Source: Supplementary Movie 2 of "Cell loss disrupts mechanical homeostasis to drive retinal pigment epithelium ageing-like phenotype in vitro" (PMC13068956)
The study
The authors grow RPE cells derived from human induced pluripotent stem cells (iRPE) as a monolayer on soft 4 kPa laminin-coated polyacrylamide hydrogels. They trigger death of some cells on demand and ask how the remaining monolayer's structure, mechanics and uptake of photoreceptor fragments compare with controls.

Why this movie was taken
It illustrates the nanoindentation method used to measure monolayer stiffness. A live iRPE monolayer (described simply as iRPE, not as density-reduced) is labelled with SiR-Actin, shown in grey, which reports F-actin. A spherical probe, 20 µm in diameter, presses on the apical side at successive positions in a matrix scan; the methods give 16 indentations per scan, each 6 µm into the cells. The methods describe an inverted epifluorescence microscope. Left: overview, scale bar 50 µm. Right: zoomed-in view, scale bar 10 µm. The printed clock runs from 00:00 to 05:00 min over 61 frames, so about 5 s per frame if it reads min:s.

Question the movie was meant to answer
What, if anything, happens to the cells and their actin-labelled borders while the probe indents the monolayer, and over what area?

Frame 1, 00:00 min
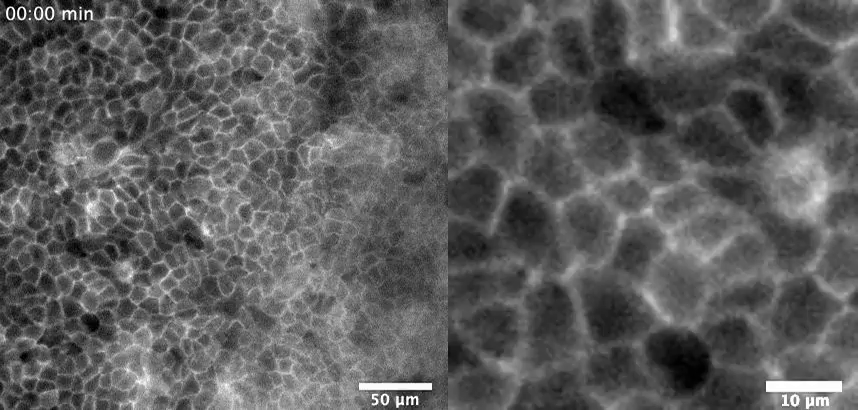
The retinal pigment epithelium works as a single mechanical sheet: each cell is joined to its neighbours by junctions backed by a circumferential belt of actin, and myosin pulling on these belts is known to keep such epithelia under tension. In the eye, this sheet seals the outer blood-retina barrier, and its actin-rich apical surface engulfs shed photoreceptor fragments. Here SiR-Actin reports F-actin, and the iRPE cells form a confluent, closely packed mosaic of polygons roughly 7–12 µm across, with shared borders that are mostly continuous and no obvious gap.

F-actin is uneven between cells. A few are very dim inside, and some borders or patches are bright, perhaps because of differences in cortical actin, cell height or apical protrusions. The borders blur toward one side of the overview; in widefield imaging, that more likely reflects cells outside the focal plane than lost junctions.

The probe will press the apical side 6 µm deep. By simple geometry, a 20 µm sphere at that depth would contact a patch about 18 µm wide, so several cells and their junctions should share the load, with the soft gel probably yielding too. No indentation is identifiable yet, so this frame serves as a provisional reference, although a single frame cannot show whether the probe is already touching.

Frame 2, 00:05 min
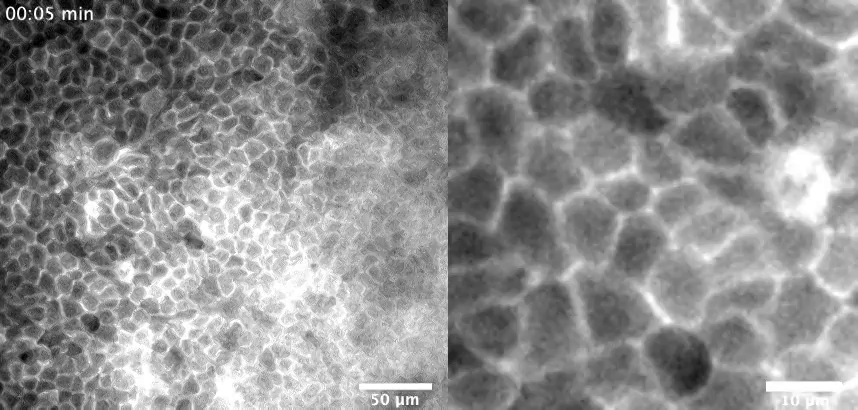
The epithelium holds its architecture over these 5 s: the same cells keep the same neighbours, outlines and dim or bright identities, and no border visibly breaks, bends or draws toward a point. The monolayer therefore gives no clear sign of deformation yet.

The SiR-Actin signal does rise strongly across a region well over 100 µm wide, far beyond the roughly 18 µm patch the sphere could touch. Cell interiors brighten along with borders, and already bright cells saturate. New F-actin is an unlikely cause, because assembly would have to occur almost simultaneously in scores of cells without changing their shape. In other epithelial cells, a sudden mechanical stimulus can trigger a calcium-driven actin reset that starts within seconds, but it lowers cortical actin while actin gathers around the nucleus, and it takes a minute or more to reverse (PMC5140269); here the borders do not dim and no ring appears. More probably, the approaching probe or its holder reflects light back onto the cells, so brightness here cannot be read as actin content. Contact remains unproven; local displacement or defocus of borders would be better evidence.

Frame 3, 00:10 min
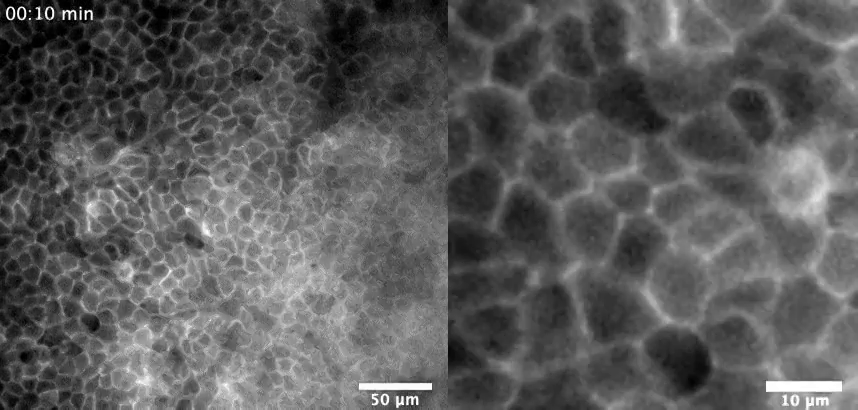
The epithelium is still mechanically quiet. Cells keep the same neighbours, corners and border shapes in both views, including the very dim cells and the bright rounded actin patch in the zoomed area, and no group of borders shifts, bows or drops out of focus together over a probe-sized patch. If the sphere is already loading the sheet, any sideways strain at the junctions is too small to see here.

The SiR-Actin rise has reversed within 5 s, in interiors and borders alike and across scores of cells. Cortical actin in other cells typically turns over in tens of seconds, so assembly followed by synchronous disassembly, with no change in shape or tension, is very unlikely. The reversal strengthens the view that the F-actin did not change; the cause is probably optical, but my earlier attribution to the approaching probe was too specific, since a lamp or exposure fluctuation would fit equally well.

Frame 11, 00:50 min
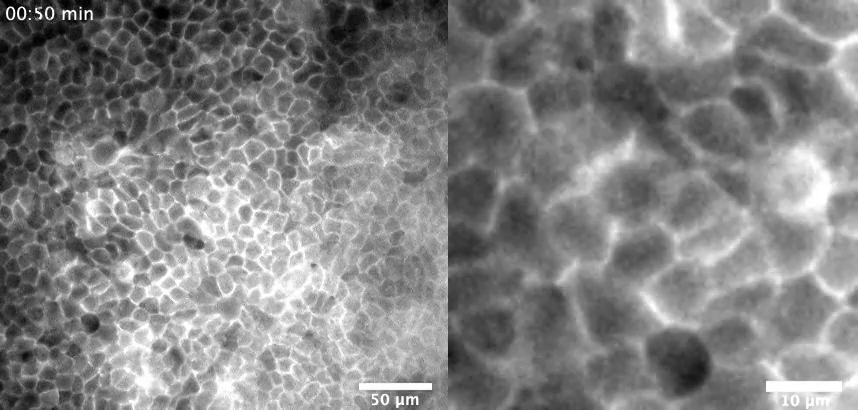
The monolayer now deforms locally and springs back, the first good evidence of probe contact. Most of the change is complete by 00:15, within a single 5 s interval: a dim central cell in the zoomed area widens, and its neighbours' borders bow outward. Through 00:30 the distortion deepens only slightly, with the small oval cell beside it losing its outline. By 00:35 nearly the original mosaic is back, with the same neighbours, so junctions probably yielded without separating and the response is largely elastic.

The sheet stays released at 00:40, and at 00:45 the oval cell is at most slightly broader. By 00:50 a second press is fully formed: the oval cell is clearly broadened, the dim cell is flattened away from it, and the border on the far side is a thick, bright band. The centre of distortion has moved by about 4 µm, which fits the probe stepping to a new position.

The sphere probably pushes cells down and aside, tilting their lateral actin walls so more F-actin overlaps in projection; recovery within 5 s argues against new assembly. Pushing cells through the focal plane may exaggerate the widening. Clear distortion spans roughly 25 µm, several cells, with borders moving about 1–1.5 µm near the centre, while the dark rounded cell and bright actin patch beyond stay put.

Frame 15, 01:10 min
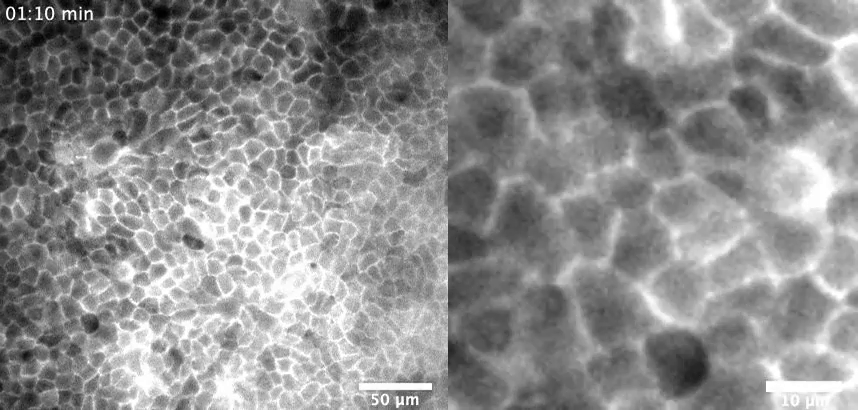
The epithelium holds this second deformation for about 15 s, then lets go within a single 5 s interval. After at most a slight deepening by 00:55, the oval cell stays broad and the dim cell below it stays flattened through 01:05, with little visible creep. The sheet had therefore probably reached its new shape soon after loading. Force could still have relaxed at constant depth, through actin turnover or fluid movement, without showing here.

By 01:10 the oval cell has narrowed, the dim cell has lengthened again, and a small cell squeezed into a dark strip beyond the thick band has rounded out. The band itself thins into ordinary cell borders, supporting tilted, overlapping actin walls rather than new F-actin. The same neighbours rejoin at the same corners, so the recovery looks largely elastic again, with no visible junction rupture. The bright actin patch and dark rounded cell stay in place, keeping the clear distortion local. The probe has probably lifted off, though it is not itself visible.

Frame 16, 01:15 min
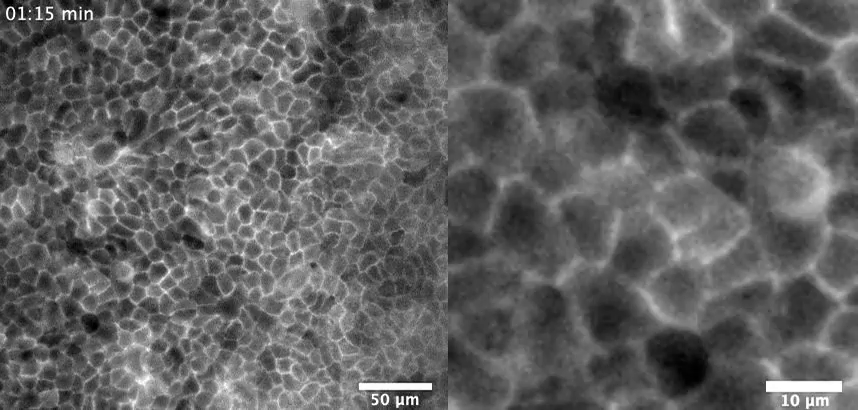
The monolayer keeps its recovered shape, with no convincing sign of another load. Across the overview, the same cells keep their neighbours and corners. In the zoomed area, the broad polygonal cell near the centre, the dark rounded cell and the bright actin patch stay in place. That the mosaic is still intact 5 s after release argues against delayed junction failure.

Between the very dim cell and that polygon, several small cells, including the oval one just pressed, lose crisp outlines, and the border separating them becomes a diffuse haze. Their borders do not move, however, and nothing bows around them, so the haze more likely reflects apical actin still slightly tilted or out of focus after the second press than a new contact.

SiR-Actin signal also falls by about 30% in scores of cells, but the contrast of their borders barely changes. Simultaneous F-actin loss would weaken the borders too, so losing a smooth veil of extra light fits better. It comes one frame after the cells were released, perhaps as the probe withdraws.

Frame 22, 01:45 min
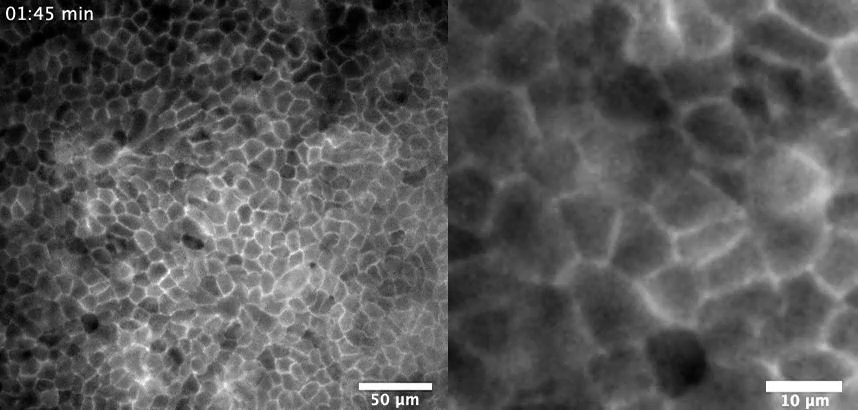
The monolayer takes a third local load, which arrives abruptly. At 01:20 the cells are still shaped as at 01:15, although the SiR-Actin veil falls by a further fifth, so brightness and loading are not tied frame by frame. By 01:25 the small cells between the very dim cell and the central polygon give way to a rounded outline about 12 µm wide with a thick, diffuse rim on one side. The polygon and the narrow cell behind it are compressed away from it, while the very dim cell borders it on the opposite side. F-actin at the rim is probably tilted lateral cortex seen in overlap.

The cells hold this shape for about 15 s with little further change, then the rim vanishes between 01:40 and 01:45. Neighbours stay joined, but a faint dim oval remains beside the very dim cell and the polygon is still somewhat flatter than at 01:15. Recovery is therefore incomplete, or the probe is still partly in contact.

The bright actin patch, the dark rounded cell and, elsewhere, a rosette of elongated cells keep their shape, so visible strain stays within a few cells. The new, uneven dimming toward the overview's edges looks optical rather than like actin loss.

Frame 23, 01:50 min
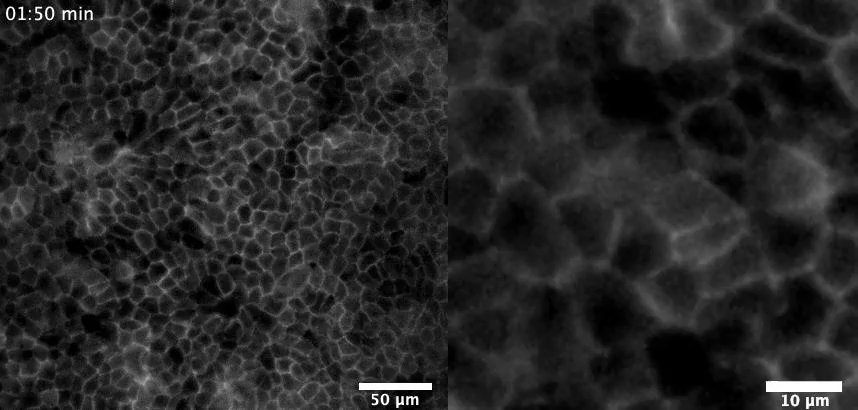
The monolayer completes more of its recovery from the third press. The faint dim oval that remained at 01:45 beside the very dim cell fades, and small rounded cell outlines reappear there, so this release took more than one 5 s interval. The central polygon and the narrow cell behind it look slightly fuller. Close to the pressed spot the small cells remain hazy and match their pre-press outlines less well than cells farther out do, which may mean a little strain or tilt is left. No border bows, so another contact is not evident.

Across the overview the same cells meet at the same corners, and the elongated rosette, the bright actin patch and the dark rounded cell hold their outlines, so no delayed junction failure follows.

SiR-Actin signal drops by more than half everywhere, leaving dim interiors nearly black, while border contrast falls only about a tenth. Losing a veil of stray light would do this more readily than F-actin loss in scores of unchanged cells, or than simple lamp flicker, which I had earlier thought equally likely. The drop again comes one frame after the rim vanished, so the probe may still have been close at 01:45.

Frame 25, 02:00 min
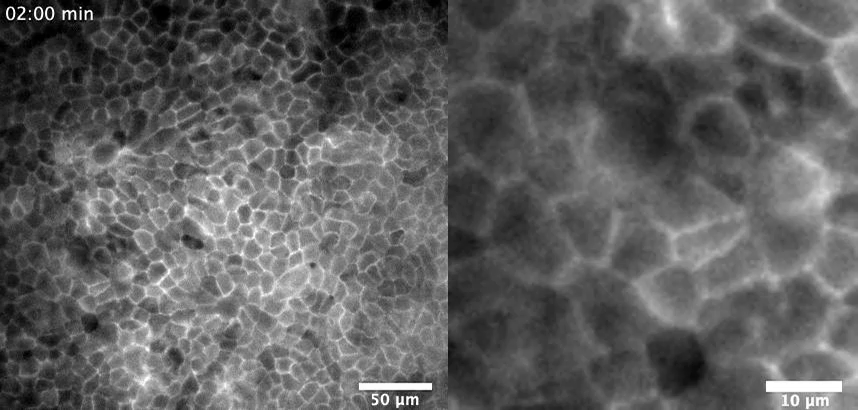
The monolayer takes a fourth local load between 01:55 and 02:00. At 01:55 the cells are still shaped as at 01:50, so the haze there was not an early contact. At 02:00 a dark, diffuse-edged patch about 12–13 µm across lies between the very dim cell and the small cells facing the central polygon. It borders and partly overlaps the dim cell, so the two dark areas run together. The patch is more likely a shallow pit pushed below focus by the probe than the dim cell itself spreading. The small cells there are displaced or lost from focus, and the polygon looks somewhat flatter.

The narrow cell behind the polygon, the bright actin patch and the dark rounded cell barely move, and the overview mosaic keeps its neighbours, so strain again seems confined to a few cells.

SiR-Actin brightens over roughly 200 µm, filling even dim interiors, but hardly changes at the overview's corners. Because recent drops followed release and this rise accompanies loading, light returned by the probe or its holder again seems likelier than F-actin assembly or lamp flicker.

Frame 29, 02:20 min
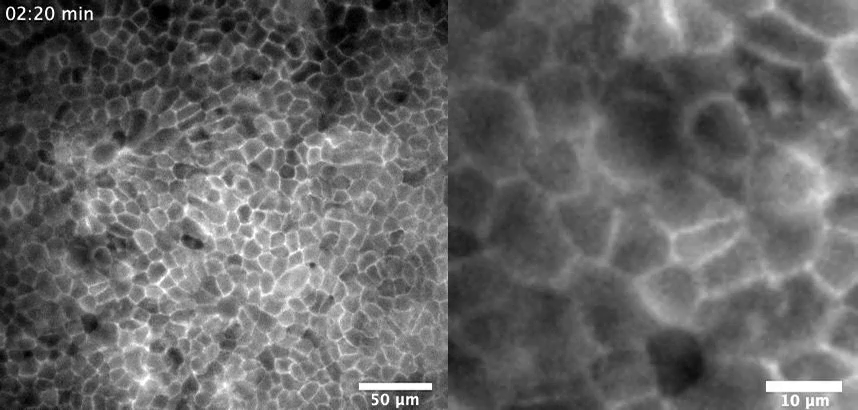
The monolayer holds its fourth load for the whole interval, which confirms the contact at 02:00. By 02:05–02:10 the dark patch beside the very dim cell is clearly a pit about 12–13 µm wide with a rounded, diffuse rim toward the small cells and the polygon. A faint arc of border now separates it from the dim cell, which persists as a narrow dark strip on its other side, so the dim cell is being pressed at its edge rather than spreading. After that the pit's width barely changes through 02:20. As in the earlier presses, the cells reach a new shape within 5–10 s and then show little visible creep. The rim is probably displaced lateral cortex seen in overlap, since it fades into neighbouring borders without any sign of rupture.

The polygon remains flattened, while the narrow cell behind it, the round cell beside the dim one and the bright actin patch stay essentially in place, so strain is still confined to a few cells. The load is not yet released.

SiR-Actin signal stays raised throughout the hold, consistent with probe-related light rather than F-actin assembly.

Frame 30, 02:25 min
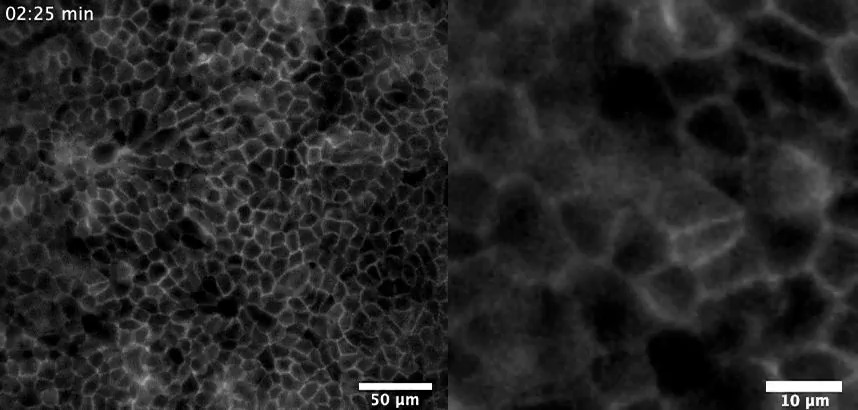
The monolayer releases its fourth load within this 5 s interval. In the zoomed area, the pit and its diffuse rim disappear, leaving the very dim cell roughly 9–10 µm across with its former angular outline. The round cell beside it turns more angular, and some small neighbours become visible again where the pit had been. The same cells meet again, so this recovery also looks fast and largely elastic, with no visible rupture. The polygon seems slightly fuller, but haze remains between it and the dim cell, so recovery there is incomplete or the small cells' apical actin is still out of focus.

SiR-Actin falls by about 60% in scores of cells that keep their shape, with much less loss of border contrast, and already dim interiors go nearly black, so these dark cells are probably not new gaps or deaths. Similar drops came at 01:15 and 01:50, each around release and 35 s apart. That regularity fits the probe's scan cycle better than random lamp flicker or F-actin loss.

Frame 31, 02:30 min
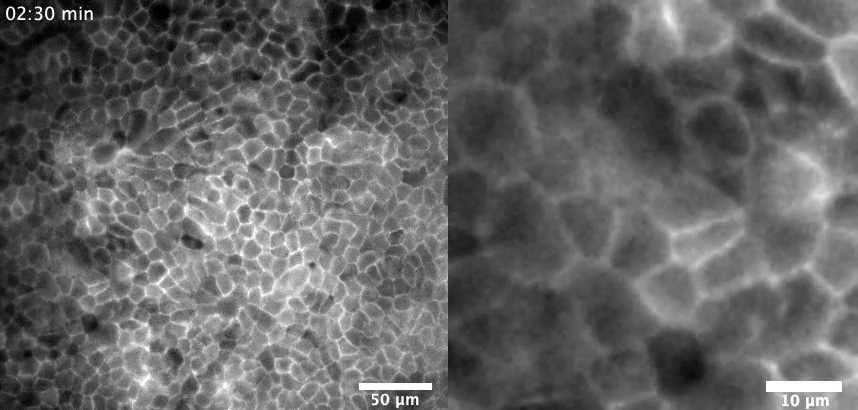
The monolayer appears to be starting a fifth local load, only 5 s after the fourth was released. In the zoomed area a shallow dark zone appears against the very dim cell on the side of the central polygon, so that the dark area as a whole lengthens from about 9–10 µm to roughly 13–14 µm. It has no actin rim yet and changes a much smaller area than a full press. The probe is probably just touching the apical surface there, though extra light softens the edges and contact is unproven. The polygon looks flatter on that side, and the round cell beside the dim one loses its angular corners. The narrow cell behind the polygon, the bright actin patch and the dark rounded cell hold their places.

SiR-Actin brightens in scores of cells whose corners and neighbours do not change, again coinciding with renewed contact, so probe-related light remains likelier than F-actin assembly. Cells that looked black at 02:25 now show grey interiors; that alone could be added light, but the unchanged borders around them argue against new gaps.

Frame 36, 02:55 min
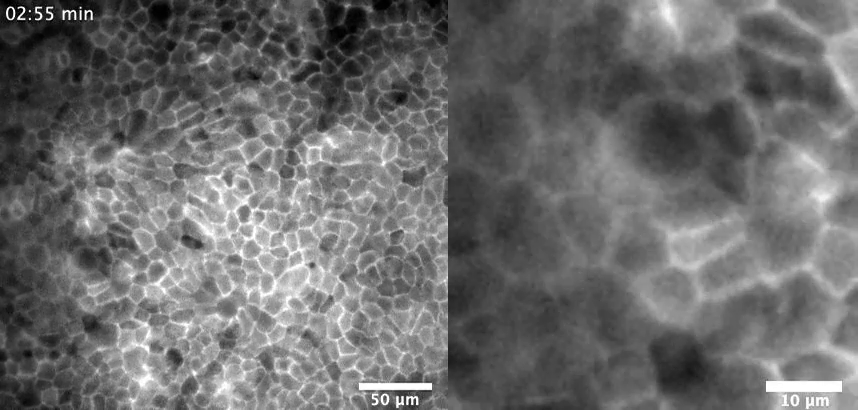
The monolayer now carries its fifth load fully, and the main strain lies beside the round cell. Between 02:30 and 02:40 the shallow dark zone becomes a rounded pit about 10–12 µm wide with a diffuse rim, centred about 4–5 µm to one side of the fourth pit. The very dim cell survives as a separate dark strip at its edge. The round cell is squeezed into a crescent against the pit, and the shared cortex bends without visibly breaking.

From 02:40 the cells hold this shape with only slight further compression of the crescent, again a fast change followed by little creep. The narrow cell, bright actin patch and dark rounded cell stay in place.

Cells on the dim cell's other side gradually lose crisp borders. This is probably not the load sinking the sheet: in the overview the same side has been losing sharpness far beyond the probe's reach, while the opposite side has been sharpening, so the focal plane seems to be drifting across a tilted monolayer.

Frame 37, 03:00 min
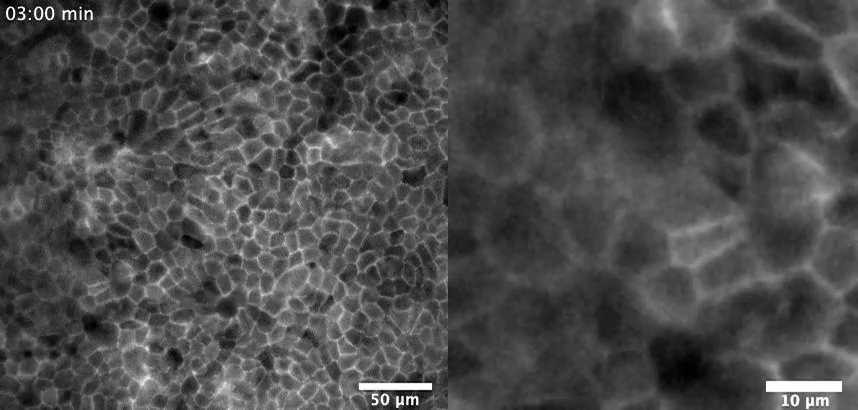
The monolayer releases its fifth load within this 5 s interval. In the zoomed area the pit loses its rounded profile, and the round cell refills from a crescent about 6 µm wide to roughly 7–8 µm, with a light border again visible on the side where it was pressed. Only a diffuse dim zone remains beside the very dim cell. The same cells meet again, so the shared cortex had bent rather than torn. Stored elastic strain in the cells and gel probably drives this recovery, since actin remodelling would be expected to take longer.

Cells on the dim cell's other side stay blurred despite the release, as expected if that blur comes from drifting focus rather than from the load.

SiR-Actin drops by about 30% in scores of cells of unchanged shape, again 35 s after the last such drop. This fourth evenly spaced fall strengthens the link to the scan cycle over F-actin loss.

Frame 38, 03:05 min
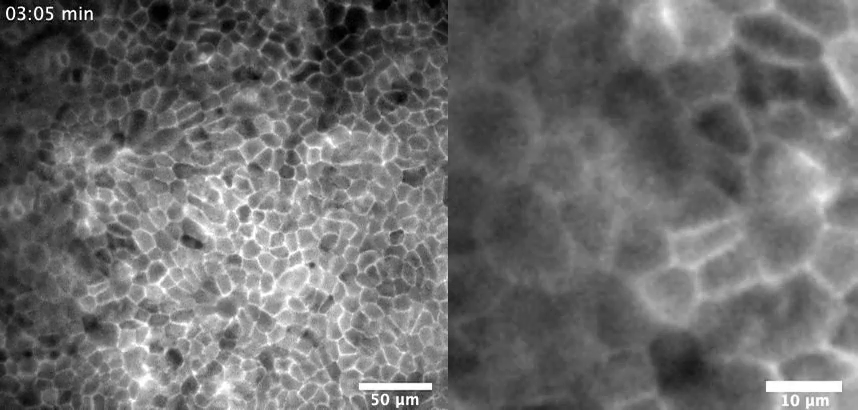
The monolayer is probably beginning a sixth load, but deformation is still slight. In the zoomed area a shallow dim dip forms between the very dim cell and the central polygon, a few micrometres from the fifth pit toward the polygon, and its edge is too diffuse to prove contact. The round cell, narrow cell and bright actin patch hold their shapes, and across the overview the same neighbours meet at the same corners, so the fifth press left no visible delayed junction failure.

Cells on the dim cell's far side show faint rounded borders again. Their focus has hardly changed since 03:00, so this is probably added light making faint cortex easier to see, not slow elastic recovery.

SiR-Actin rises strongly in scores of unchanged cells, most toward the middle of the overview and little at its edges. Coming 5 s after release, as at 02:30, it fits light returned by the descending probe better than F-actin assembly.

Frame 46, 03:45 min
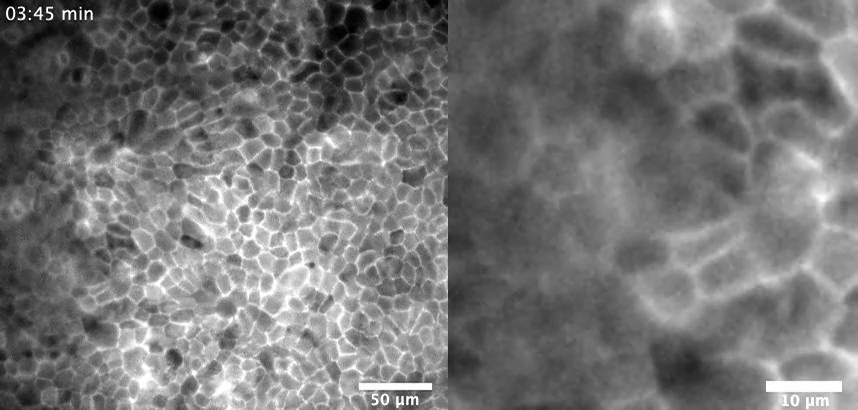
The monolayer takes a full sixth load, confirming the contact suspected at 03:05, recovers, and then starts to yield at a new spot. The shallow dip deepens at 03:10, and by 03:15 it is a rounded pit about 10 µm wide, with a diffuse actin rim bringing it to roughly 15 µm. Small cells beside it are squeezed into narrow wedges. The shape barely creeps through 03:30 and is gone by 03:35, with the wedges widening again, still joined. At that moment SiR-Actin dims by about 30% across the overview and returns by 03:40, a fifth fall at the same 35 s spacing, again without sheet-wide shape change.

From 03:40 a shallow dip reappears a few micrometres farther toward two bright-bordered elongated cells and persists at 03:45 without a full rim. A small cell beside them flattens from about 6 to 5 µm, and the nearer elongated cell narrows. The probe is probably already touching lightly for a seventh load, as it seemed to before the fifth and sixth.

The bright actin patch stays put. The blur on the far side continues the slow focus drift seen across the overview.

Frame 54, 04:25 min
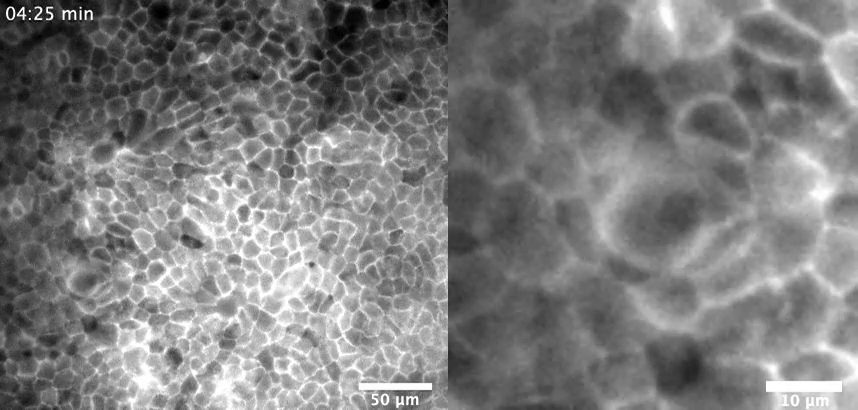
The monolayer completes a seventh load and takes an eighth about 3 µm nearer the two elongated cells. At 03:50 the shallow dip becomes a round pit about 10 µm wide, and its diffuse F-actin rim brings it to about 15 µm. The small cell is pressed into a wedge about 4 µm thick and the nearer elongated cell loses its outline. Little changes through 04:05. At 04:10 the rim is gone but a dip remains and the small cell is still flat, as at 03:45, so the cells are only partly released. By 04:15 the dip fades and the small cell is about 6.5 µm thick, still joined to its neighbours.

At 04:20 the shallow dip and the flattened small cell return, probably light contact. At 04:25, 35 s after the seventh pit appeared, the small cell is a strip about 3 µm thick and both elongated cells curve around the new pit. Repeated bending of the same borders has not visibly separated them.

At 04:15 borders also sharpen well beyond the pit, while the overview's opposite side softens slightly: a focus shift, which may exaggerate the small cell's recovery. Its flattening at 04:20 occurs at unchanged focus and is therefore probably real.

